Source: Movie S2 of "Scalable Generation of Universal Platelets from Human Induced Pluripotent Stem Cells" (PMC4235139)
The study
The authors derive megakaryocytes and platelets from human induced pluripotent stem cells (iPSCs) without serum or feeder cells, and test the platelets in vitro and in living mice.

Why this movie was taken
It is the no-inhibitor condition of the in vivo test; a companion movie uses ReoPro, an inhibitor of human αIIbβ3 integrin. Intravital microscopy of a cremaster muscle arteriole in a living male NOD/SCID mouse depleted of macrophages. The arteriole wall is injured with a micropoint laser, and human iPSC platelets (3 million per mouse) are infused through a femoral artery cannula immediately afterwards. Single panel: grey is bright field; red is Dylight 649 anti-mouse CD42 antibody (mouse platelets); green is calcein AM (infused human iPSC platelets); yellow is overlap of green and red. The printed clock runs from about 45 s to 3 min 46 s; its zero relative to the injury is not stated. No scale bar is given.

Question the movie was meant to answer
How do mouse platelets and infused human iPSC platelets behave at the injury site over time, and where is each found?

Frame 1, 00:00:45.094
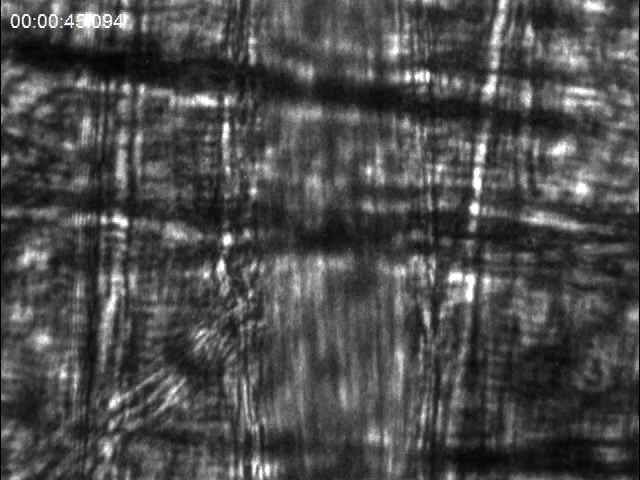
A living arteriole crosses the cremaster muscle here. Its endothelium and thin smooth-muscle coat show as paired longitudinal lines, and muscle fibres probably make the dark bands running across it. Blood is flowing: red cells move too fast to resolve and smear into streaks along the vessel axis, so the lumen is open. A narrower structure meeting the wall obliquely may be a side branch.

Intact endothelium normally keeps platelets quiescent by releasing nitric oxide and prostacyclin and by covering the collagen beneath. From other work, a laser injury removes some of that restraint and generates thrombin. Platelets then tether through GPIb (part of the CD42 complex) to von Willebrand factor, activate αIIbβ3 integrin, and crosslink through fibrinogen into a plug. The experiment asks whether calcein-loaded human iPSC platelets can join a plug built by the mouse's own CD42-labelled platelets, here with αIIbβ3 unblocked.

At this moment neither platelet population has accumulated detectably: no CD42 or calcein signal stands out along the wall or in the lumen, and no thrombus interrupts the flow streaks. The vessel is therefore at baseline, either uninjured or too recently injured for a plug to form; the frame cannot say which, and no lesion is identifiable.

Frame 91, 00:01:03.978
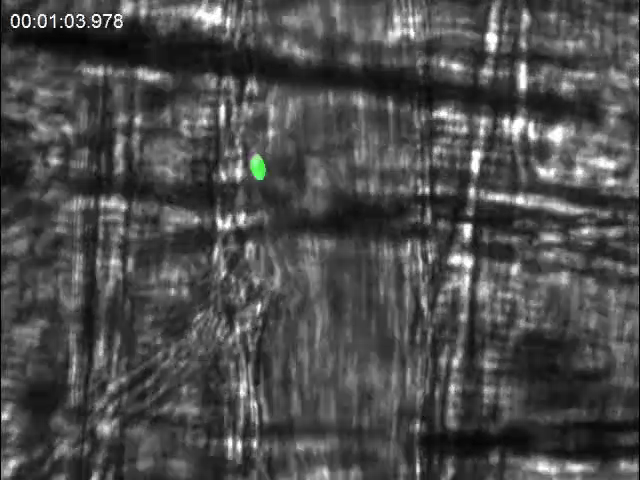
Infused human iPSC platelets are already circulating through this arteriole, and one is now close to its wall. A large calcein-positive body crossed mid-lumen at 0:54.0, smaller ones passed at 0:58.8, 0:59.1, 1:00.3 and 1:03.2, and none was still in place about 0.4 s later, so these were carried by the blood. The cannula infusion has therefore delivered human platelets before any plug is detectable. Calcein is retained only by cells with active esterases and an intact membrane, so these are probably living platelets or small clusters.

The body seen now lies at the luminal edge of the wall, just along the vessel from the presumed side branch, and was absent about 0.4 s earlier. It stays compact while red cells beside it smear into streaks, which suggests slowing near the wall, perhaps by GPIb binding von Willebrand factor. A single sighting cannot separate tethering from passage in the slow near-wall layer, where red cells normally push platelets.

No CD42 signal accompanies it, so no mouse plug is detectable. The lumen remains open, and no lesion can be identified.

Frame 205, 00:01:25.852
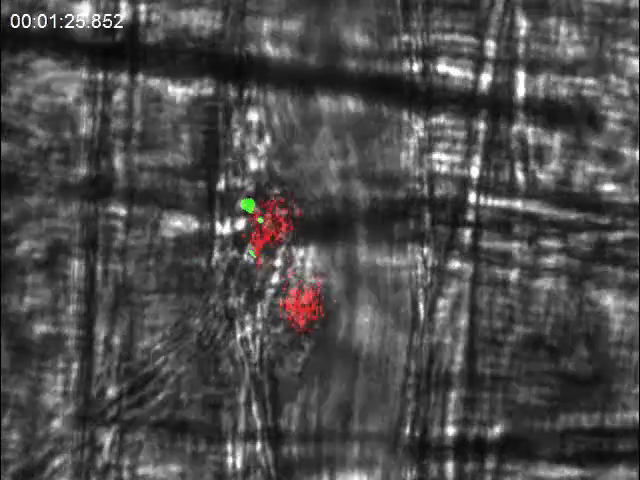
The arteriole is now building a haemostatic plug at the wall beside the presumed branch, which identifies the likely injury site. The human platelet seen at the wall at 1:04 was gone within about 0.5 s, so it was in transit or only briefly tethered.

The plug begins before either label reports it. By about 1:13 an unlabelled granular swelling bulges from the wall into the lumen and flow streaks bend around it, probably early platelets below the CD42 detection limit, though swollen wall could contribute. Human platelets lodge after that: a small calcein-positive body at 1:14.0, seen again at 1:15.3 with a larger neighbour, just along the wall from the swelling. Both stay there, whereas one near the opposite wall holds for only about 0.4 s. This favours local adhesion, perhaps through GPIb or αIIbβ3.

CD42 signal is faint and patchy from about 1:16-1:18, then forms two separate masses by 1:25, one of them where the swelling protruded. Such acceleration is expected if thrombin and ADP recruit more mouse platelets. The human platelets sit at the wall-side edge of the other mass, with little overlap. The far side of the lumen remains open.

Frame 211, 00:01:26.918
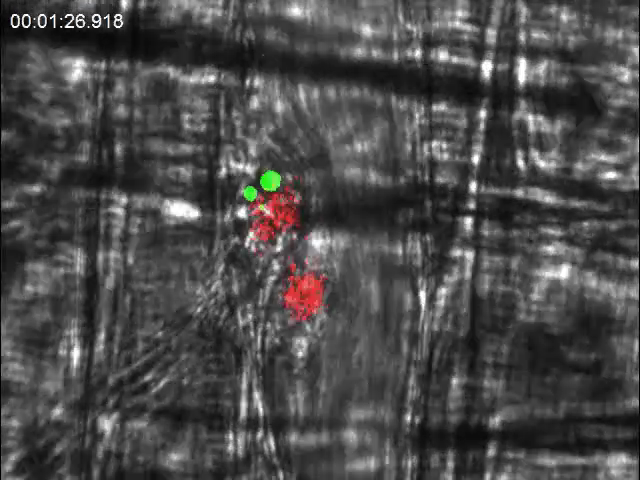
A second human iPSC platelet body reaches the plug. A large calcein-positive body appears within about 0.36 s at the end of the wall-side mouse mass facing away from the presumed branch, just lumenward of the resident human platelet. Arrival this abrupt fits delivery by blood flow rather than growth in place. It may be captured through GPIb or already-active αIIbβ3 binding fibrinogen on mouse platelets, but one sighting cannot exclude transit. Its greater size could mean a large platelet, a cluster or calcein glare.

The resident platelet holds its place beside the mass, which strengthens the case for firm adhesion. The smaller calcein signals come and go, so they are not secure evidence of platelets binding or leaving.

Mouse platelets keep arriving even over this one second: the area carrying CD42 signal rises by about a fifth, in step with the seconds before, while the two masses stay separate. Flow streaks curve around the wall-side mass, showing that it deflects blood while the rest of the lumen remains open.

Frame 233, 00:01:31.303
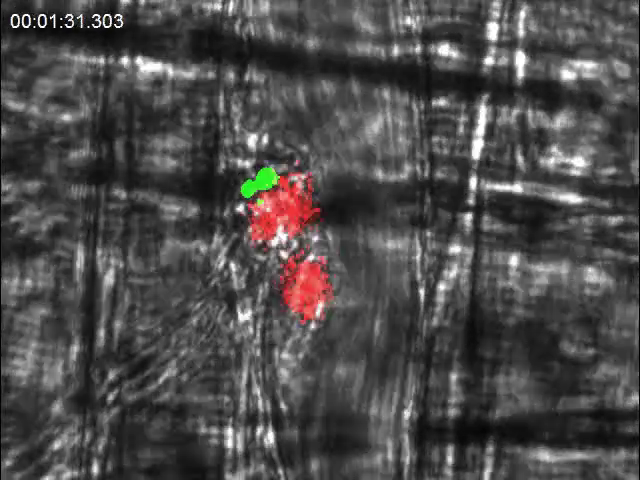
The second human iPSC platelet body is now part of the plug's edge: it has held its place for more than 4 s while blood streams past, so transit is ruled out and firm adhesion is likely, probably through αIIbβ3 binding fibrinogen. Its calcein signal joins that of the resident platelet by about 1:30. The bodies shift only slightly, so this may be contact or merging glare, not proven aggregation. Retained calcein argues against major membrane rupture. The smallest calcein body recurs at the mouse-mass edge, making it likelier to be an attached platelet or fragment than transient signal.

The mouse platelets keep accumulating. CD42-positive area grows by roughly two-thirds in these 4 s, and the wall-side mass spreads farther into the lumen, consistent with ADP and thromboxane recruiting platelets from the flow. The gap between the masses narrows without closing.

Human platelets remain few and mostly at the wall-side mass's outer edge. Around 1:30.5-1:30.9 calcein also appears briefly over the lumenal mass, the first hint of a human platelet there, but the tissue's appearance shifts at the same moment, so arrival and refocusing cannot be separated. Flow persists through the open lumen.

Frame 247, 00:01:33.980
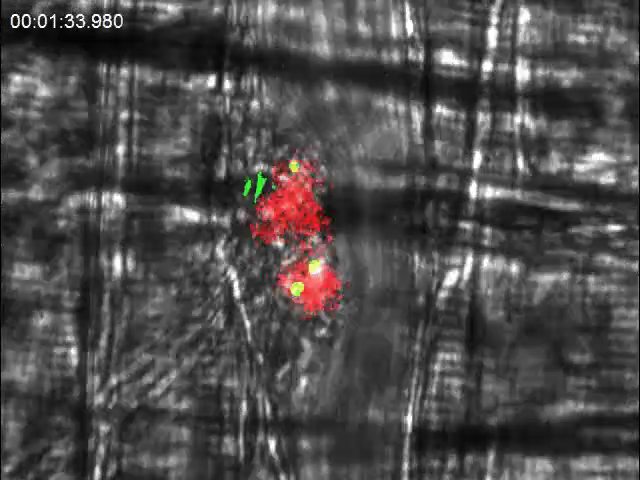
Human iPSC platelets show at both mouse platelet masses. Within the last 0.4 s, calcein spots overlapping CD42 appear at the wall-side mass's tip facing away from the presumed branch and at two places in the lumenal mass, where calcein was also glimpsed about 3 s earlier. Active αIIbβ3 on both species' platelets could bridge them through fibrinogen, but overlap in projection does not prove contact.

Between 1:32 and 1:33.2 two small calcein bodies also lie on the wall-facing flank of the wall-side mass, the nearer to the branch beside a small patch of CD42, so human platelets have begun to line that side. A separate body beyond the branch end at 1:33.6 is gone by the next view and was in transit.

The resident human pair stays lodged until about 1:33.6, then its calcein signal abruptly shrinks to two thin slivers. Partial detachment or dye loss through membrane rupture could explain this, but the surrounding tissue's appearance also shifts, as it did when calcein first showed in the lumenal mass. A focus change that hides some platelets and reveals others therefore fits better, and the pair's return would confirm it.

CD42 signal now nearly bridges the gap on the lumen side, consistent with mouse platelets linking the masses. The far lumen remains open.

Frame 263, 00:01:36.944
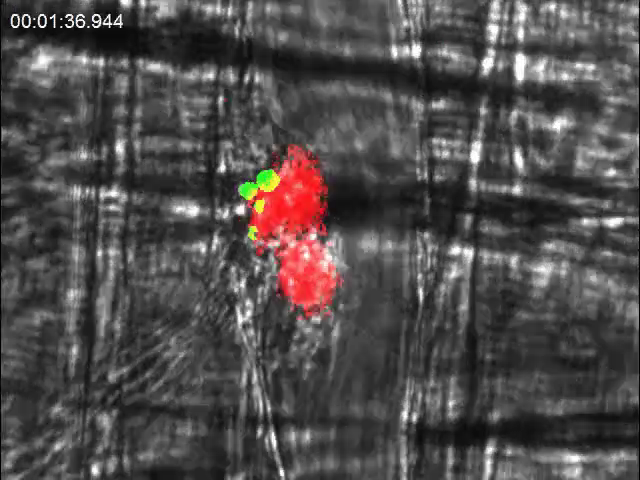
The human iPSC pair has stayed anchored to the plug: its calcein signal returns at the same site by 1:35.1, then resolves into two adjacent bodies. Lost dye could not reappear like this, so membrane rupture is very unlikely. A focus change probably hid the pair, which restores the firm-adhesion reading. The three spots at the plug tip and in the lumenal mass vanish as the pair returns, so those platelets may have left or gone out of focus.

Two smaller calcein bodies again line the wall-facing flank of the wall-side mass, one visible by 1:36.6 and another nearer the branch by 1:36.9. They occupy the sites seen at 1:32-1:33, so they are more likely resident platelets or fragments coming back into focus than new captures. CD42 increasingly overlaps the inner human platelet, as if mouse platelets were packing around it.

Mouse platelets cover about a third more area than 3 s earlier and the two masses nearly touch. Recruitment and αIIbβ3-driven packing could explain this; the rise continues through both focus states, so refocusing is not its main cause. Blood still passes through the open far lumen.

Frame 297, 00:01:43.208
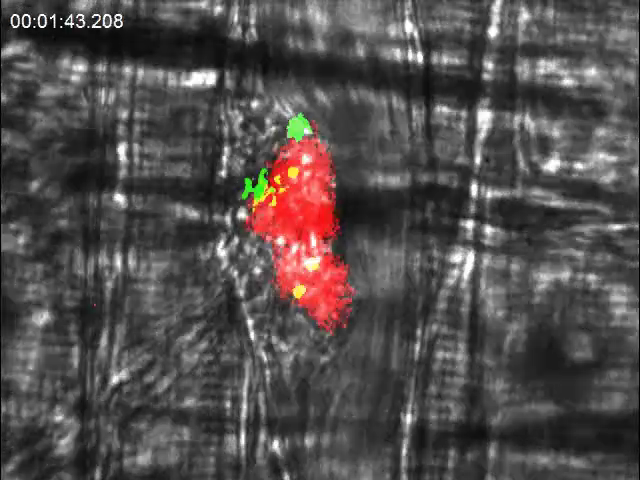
The mouse platelets have joined their two masses into one continuous plug: CD42 signal spans the former gap, although a paler waist remains, and the plug lengthens by about 14% while its area grows by more than a quarter in 6 s. Recruitment by ADP and thromboxane, with αIIbβ3-fibrinogen bridging, probably drives this; the rise is smooth across focus changes, so they do not explain it.

The human iPSC platelets hidden in both parts have reappeared. The three calcein spots, one near the tip and two in the lumenal part, return at the same sites at 1:38.8 and 1:43.2, each time the anchored pair fades to slivers. Such alternation suggests platelets lodged at different depths, in both masses.

Another human platelet, or cluster, reaches the tip facing away from the presumed branch at about 1:41.3 and is still there nearly 2 s later. It shows in both focus states and was absent from both before, so it is probably a real arrival, captured at the plug's edge. A thin calcein signal holds on the lumen-facing edge from about 1:40.7 for some 2 s and disappears only as the focus shifts, so it may also be an attached platelet. Blood still passes through the far lumen.

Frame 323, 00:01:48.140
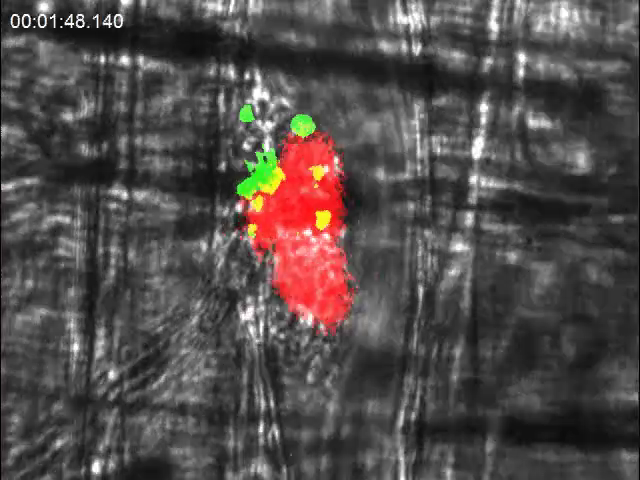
Both platelet populations are building the plug. Mouse platelets still add the most area: CD42 signal expands by about a fifth in 5 s, mostly by broadening into the lumen and filling the waist, with only about 5% more length. Human iPSC platelets rise proportionally faster from a small base, their calcein area nearly doubling.

The human platelet at the tip has now held for about 7 s against flow, which supports firm adhesion, probably through αIIbβ3. The calcein spot on the lumen-facing flank is back at the same site by about 1:44 and grows more compact, so it is probably attached and was hidden by focus; a fainter one nearer the tip follows by 1:47.4. By 1:46.2 another large body abuts the anchored pair, then becomes ragged and merges with its signal. This could be cohesion, spreading or blurred optics. By 1:47.4 a separate body lies along the wall beyond the tip, away from the mouse mass; it may be bound to damaged wall or held in slow blood.

Round, unlabelled cells, perhaps trapped red cells, become distinct in that sheltered pocket, though refocusing may have revealed them. The deeper human platelets in the lumenal part are not seen after about 1:43.6, so they may be out of focus or gone. The far lumen stays open.

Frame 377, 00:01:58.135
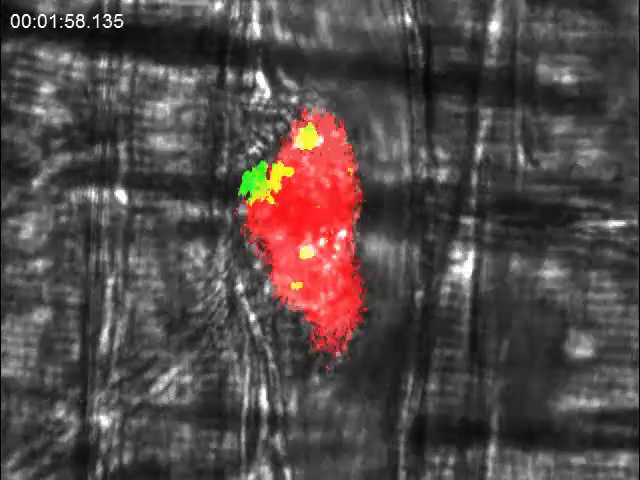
The mouse platelets keep the plug growing at close to their earlier pace: over 10 s its CD42 area rises by about 30% and its length by about 17%, extending at both ends, filling its waist and bulging farther into the lumen. This growth is gradual and spans a focus shift near 1:54, so continued recruitment, probably by ADP, thromboxane and thrombin, explains it better than refocusing. The human platelet at the tip holds its place while CD42 signal advances past it from 1:51, turning an edge platelet into an enclosed one, though projection cannot exclude overlap in depth.

Elsewhere human platelets are less secure. A small calcein body occupies the lumen-facing edge from 1:51 and is seen there repeatedly for about 6 s, with a larger one beside it at 1:56.7, but only a trace remains at 1:58.1. Weak capture and shedding into fast flow could explain the loss, as could defocus. The body along the wall fades away, as do the neighbouring round cells, so defocus may contribute there too. A deeper platelet in the lumenal part reappears by 1:55, joined by a second by 1:58, so they had probably been out of focus rather than lost. The anchored group persists, and the far lumen narrows but stays open.

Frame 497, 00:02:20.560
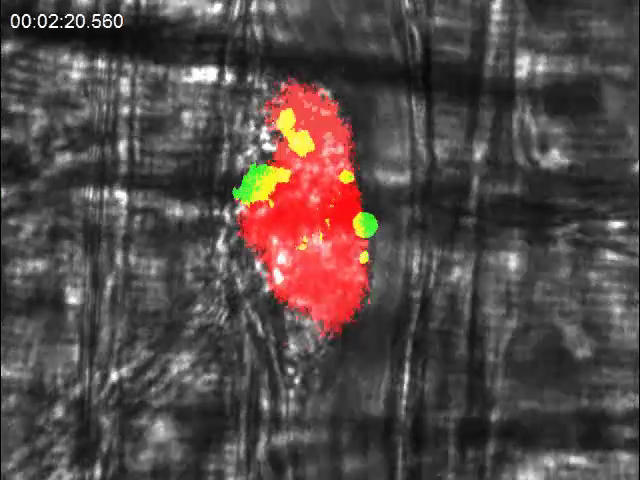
The plug passes its peak here and begins to remodel. Mouse platelets add about a fifth more CD42 area until about 2:09, widening the plug; then growth stops and the area falls a few percent. At the same time the mouse mass shifts along the vessel: from 2:09 CD42 signal creeps beyond the tip and recedes at the branch end by about a tenth of the plug's length, while the muscle, the branch and the wall-anchored human group stay in place. Flow dragging loosely bound platelets toward the tip, or recruitment at one end with shedding at the other, could explain this; tissue drift does not.

Human iPSC platelets now contribute most visibly. By 2:01.9 a long calcein aggregate overlaps the plug's middle, together with the anchored group. Up to 2:16.9 it breaks into clumps and concentrates toward the lumen, then largely disappears by 2:20.6. Shear may rearrange and strip weakly bound platelets, but signals along the wall vanish around the same time, so refocusing may contribute. A small body beside the branch end holds from about 2:00 to 2:16.

A rounded human body appears at the lumen edge at 2:16.9 and, with two smaller ones, holds for 3.7 s against flow, suggesting αIIbβ3-supported capture. The anchored group and tip platelets persist, and the far lumen stays open.

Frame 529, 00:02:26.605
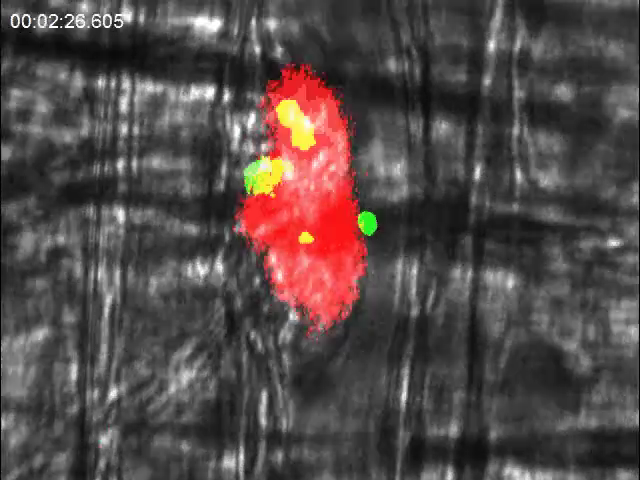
The mouse platelet mass keeps creeping along the vessel without gaining area. CD42 signal advances beyond the tip by roughly a tenth of the plug's length, while the human tip pair, the wall-anchored group and the surrounding muscle keep their places, so this is movement or recruitment of mouse platelets past fixed neighbours and not tissue drift. The branch end recedes only slightly. Loosely bound mouse platelets being drawn out by flow would fit, as would fresh capture at the tip; total CD42 area changes by only about 3%.

The rounded human iPSC platelet body at the lumen edge keeps its place for the full 6 s against flow, so it is firmly captured, probably by αIIbβ3-fibrinogen bonds. Its two small neighbours do not last. The one nearer the branch disappears by 2:24.4, before the focus visibly shifts, so shedding is likely. The other vanishes by 2:25.9 along with that shift, so its loss is unproven. A small body in the wall pocket also comes and goes within about 3 s.

As the focus shifts, scattered calcein specks in the plug's middle give way to one compact spot, more likely a deeper platelet coming into view than new aggregation. The far lumen remains open.

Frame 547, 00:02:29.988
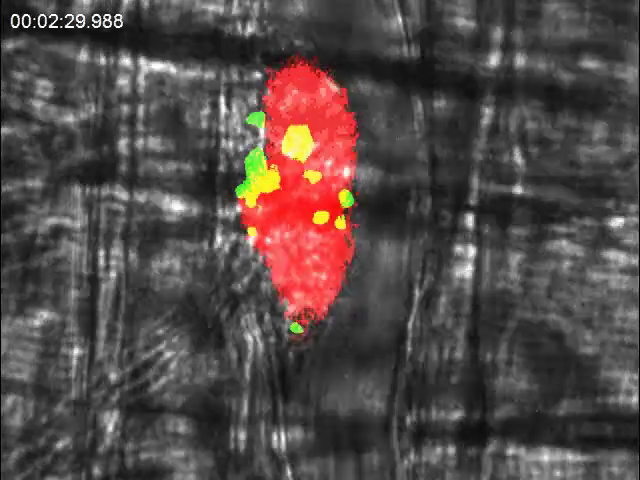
The human iPSC platelets hold their places for about 3 s, with firm adhesion outlasting the passing flow. The anchored human group, tip pair and rounded lumen-edge body keep their sites until 2:29.6. The edge body, present since 2:16.9, has now resisted flow for nearly 13 s, strengthening the case for αIIbβ3-fibrinogen capture. A small calcein body just beyond the tip at 2:28.1 is soon gone, so it was in transit or barely tethered.

Within the next 0.4 s, human platelets seem to redistribute: the tip pair becomes one compact body, scattered spots return to the plug's middle and lumen edge, and others line the wall and branch end. The surrounding muscle changes appearance simultaneously, so refocusing onto platelets at another depth is likelier than a burst of arrivals. This supports attributing part of the earlier calcein loss to defocus rather than shedding. The edge body's disappearance from its site is likewise unproven detachment.

Mouse CD42 area stays within about 2%, so recruitment and loss roughly balance, although the tip still creeps forward slightly relative to the muscle. The far lumen stays open.

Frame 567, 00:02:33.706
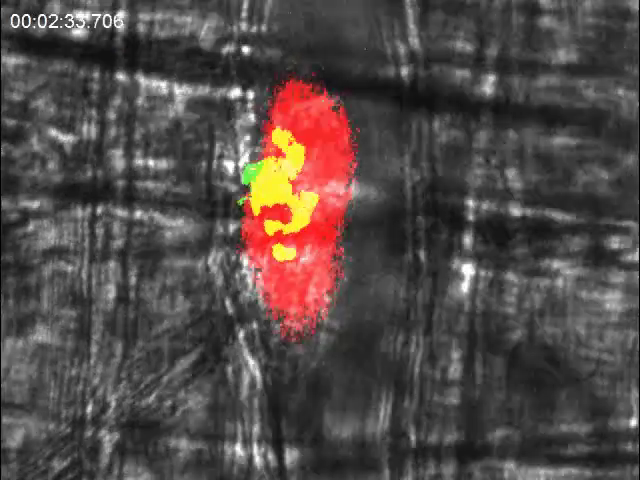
The human iPSC platelets now form a nearly continuous aggregate in the wall-side half of the plug. Within 0.4 s the compact tip body breaks up into small pieces and the anchored group broadens inward, too fast for growth and more like another depth coming into focus. The calcein bodies along the wall and at the branch end disappear by 2:30.4 and those at the lumen edge by 2:31.1, so shedding is possible but unproven.

Separate clumps then keep their places for about 2 s before joining between 2:32.6 and 2:33.4 into a branched mass. Platelet retraction through actomyosin pulling on αIIbβ3-fibrinogen bonds could draw them together, but drifting focus could also merge their signals. A compact body toward the branch holds for over 3 s, suggesting stable attachment.

Most calcein now overlaps CD42, consistent with incorporation among mouse platelets. The mouse plug shows no secure growth; its slight displacement matches that of the surrounding muscle. The far lumen stays open.

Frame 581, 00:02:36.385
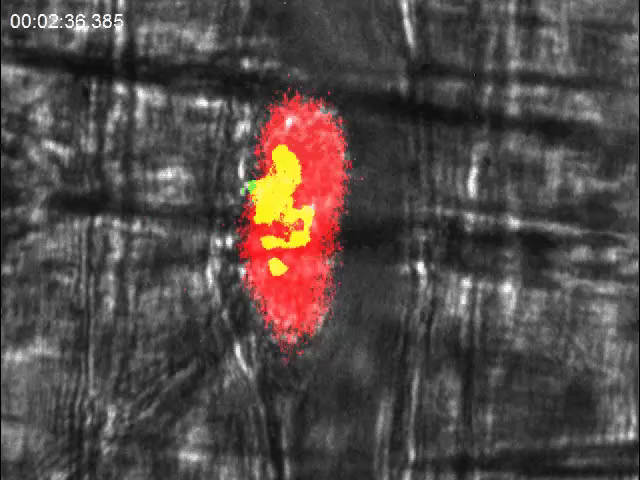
The human iPSC platelets are now held as a stable aggregate inside the mouse plug. The branched calcein mass and the separate body toward the branch keep the same arrangement for nearly 3 s, and that body has now held for about 6 s. Their slide along the vessel largely matches that of the surrounding muscle, so it is tissue motion rather than migration. Anchorage by αIIbβ3-fibrinogen bonds would explain this resistance to flow.

The mass thins and partly separates into lobes around 2:34.9, then rejoins by 2:36.0 without its parts moving closer together. This weakens my earlier suggestion that retraction joined the clumps; changing focus or signal strength explains the reversible joining better.

At the wall, the CD42-free part of the anchored human group shrinks to a small remnant. Mouse platelets may be covering it, but loss of platelets or defocus is equally possible. The mouse plug shows no secure growth, and the far lumen remains unobstructed.

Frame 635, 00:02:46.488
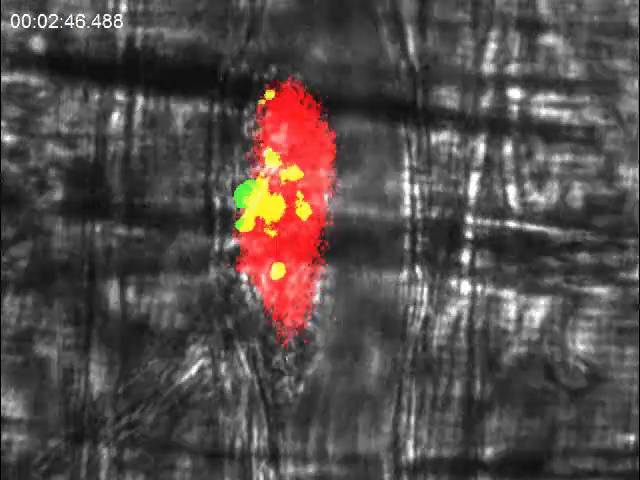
The mouse plug is slowly withdrawing from the lumen while human iPSC platelets stay embedded in it. CD42 area falls by about 10% over 10 s, mainly at the lumen-facing edge, while neighbouring muscle stays put. Nearly all of this happens before 2:44.6, when the focus is steady, so refocusing does not explain it. Shedding of loosely packed outer platelets or contraction is likelier; fading of the label could contribute.

Until 2:44.6 the branched calcein aggregate keeps its overall layout against flow, though it thins in places and its parts partly separate. Between then and 2:46.5 it becomes scattered clumps, the wall-anchored body reappears large and free of CD42, and calcein returns at the tip. The arteriole wall sharpens at the same time, so a new depth coming into focus explains this better than disaggregation or arrivals. The shrinking of the anchored group's CD42-free part around 2:36 was therefore probably defocus, not covering by mouse platelets or loss.

The compact body toward the branch has held for about 16 s and appears in both of these focus states, strong evidence for firm attachment, probably through αIIbβ3-fibrinogen bonds. The far lumen stays open.

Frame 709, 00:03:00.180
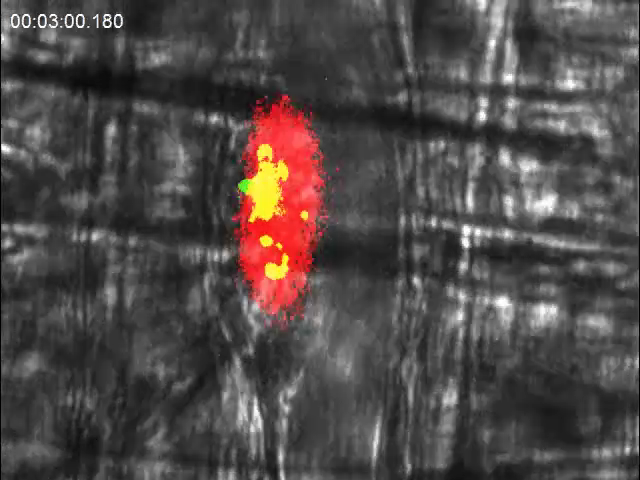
The mouse plug keeps shrinking while the human iPSC platelets inside stay anchored. CD42 signal holds its length until about 2:51.7, then shortens over the next 8 s by roughly 15%, more than tissue drift explains, and its area falls by nearly a fifth. Focus shifts accompany the first and last steps, but the decline continues between them. The main human aggregate and the compact body toward the branch keep about the same spacing, so uniform actomyosin contraction fits poorly; shedding of loosely packed platelets from the ends is possible.

The compact branchward body drops from view by 2:48.7, as a large human body appears toward the tip, then returns to its site by 2:53. The wall and muscle change appearance with it, so there are at least three views of different depths, and its return supports firm attachment. From 2:53 the layout of 2:46 largely returns, and by 3:00.2 the aggregate fills out and its CD42-free wall part shrinks, resembling the 2:36 view, so defocus is likelier than new cohesion.

Two small CD42-free human bodies also cling nearby. One just beyond the branch end is seen at 2:47-2:51 and again at the same site until about 2:55; one at the tip recurs from about 2:52.5 to 2:59.4. Both outlast simple transit and probably leave view with the focus. The far lumen stays open.

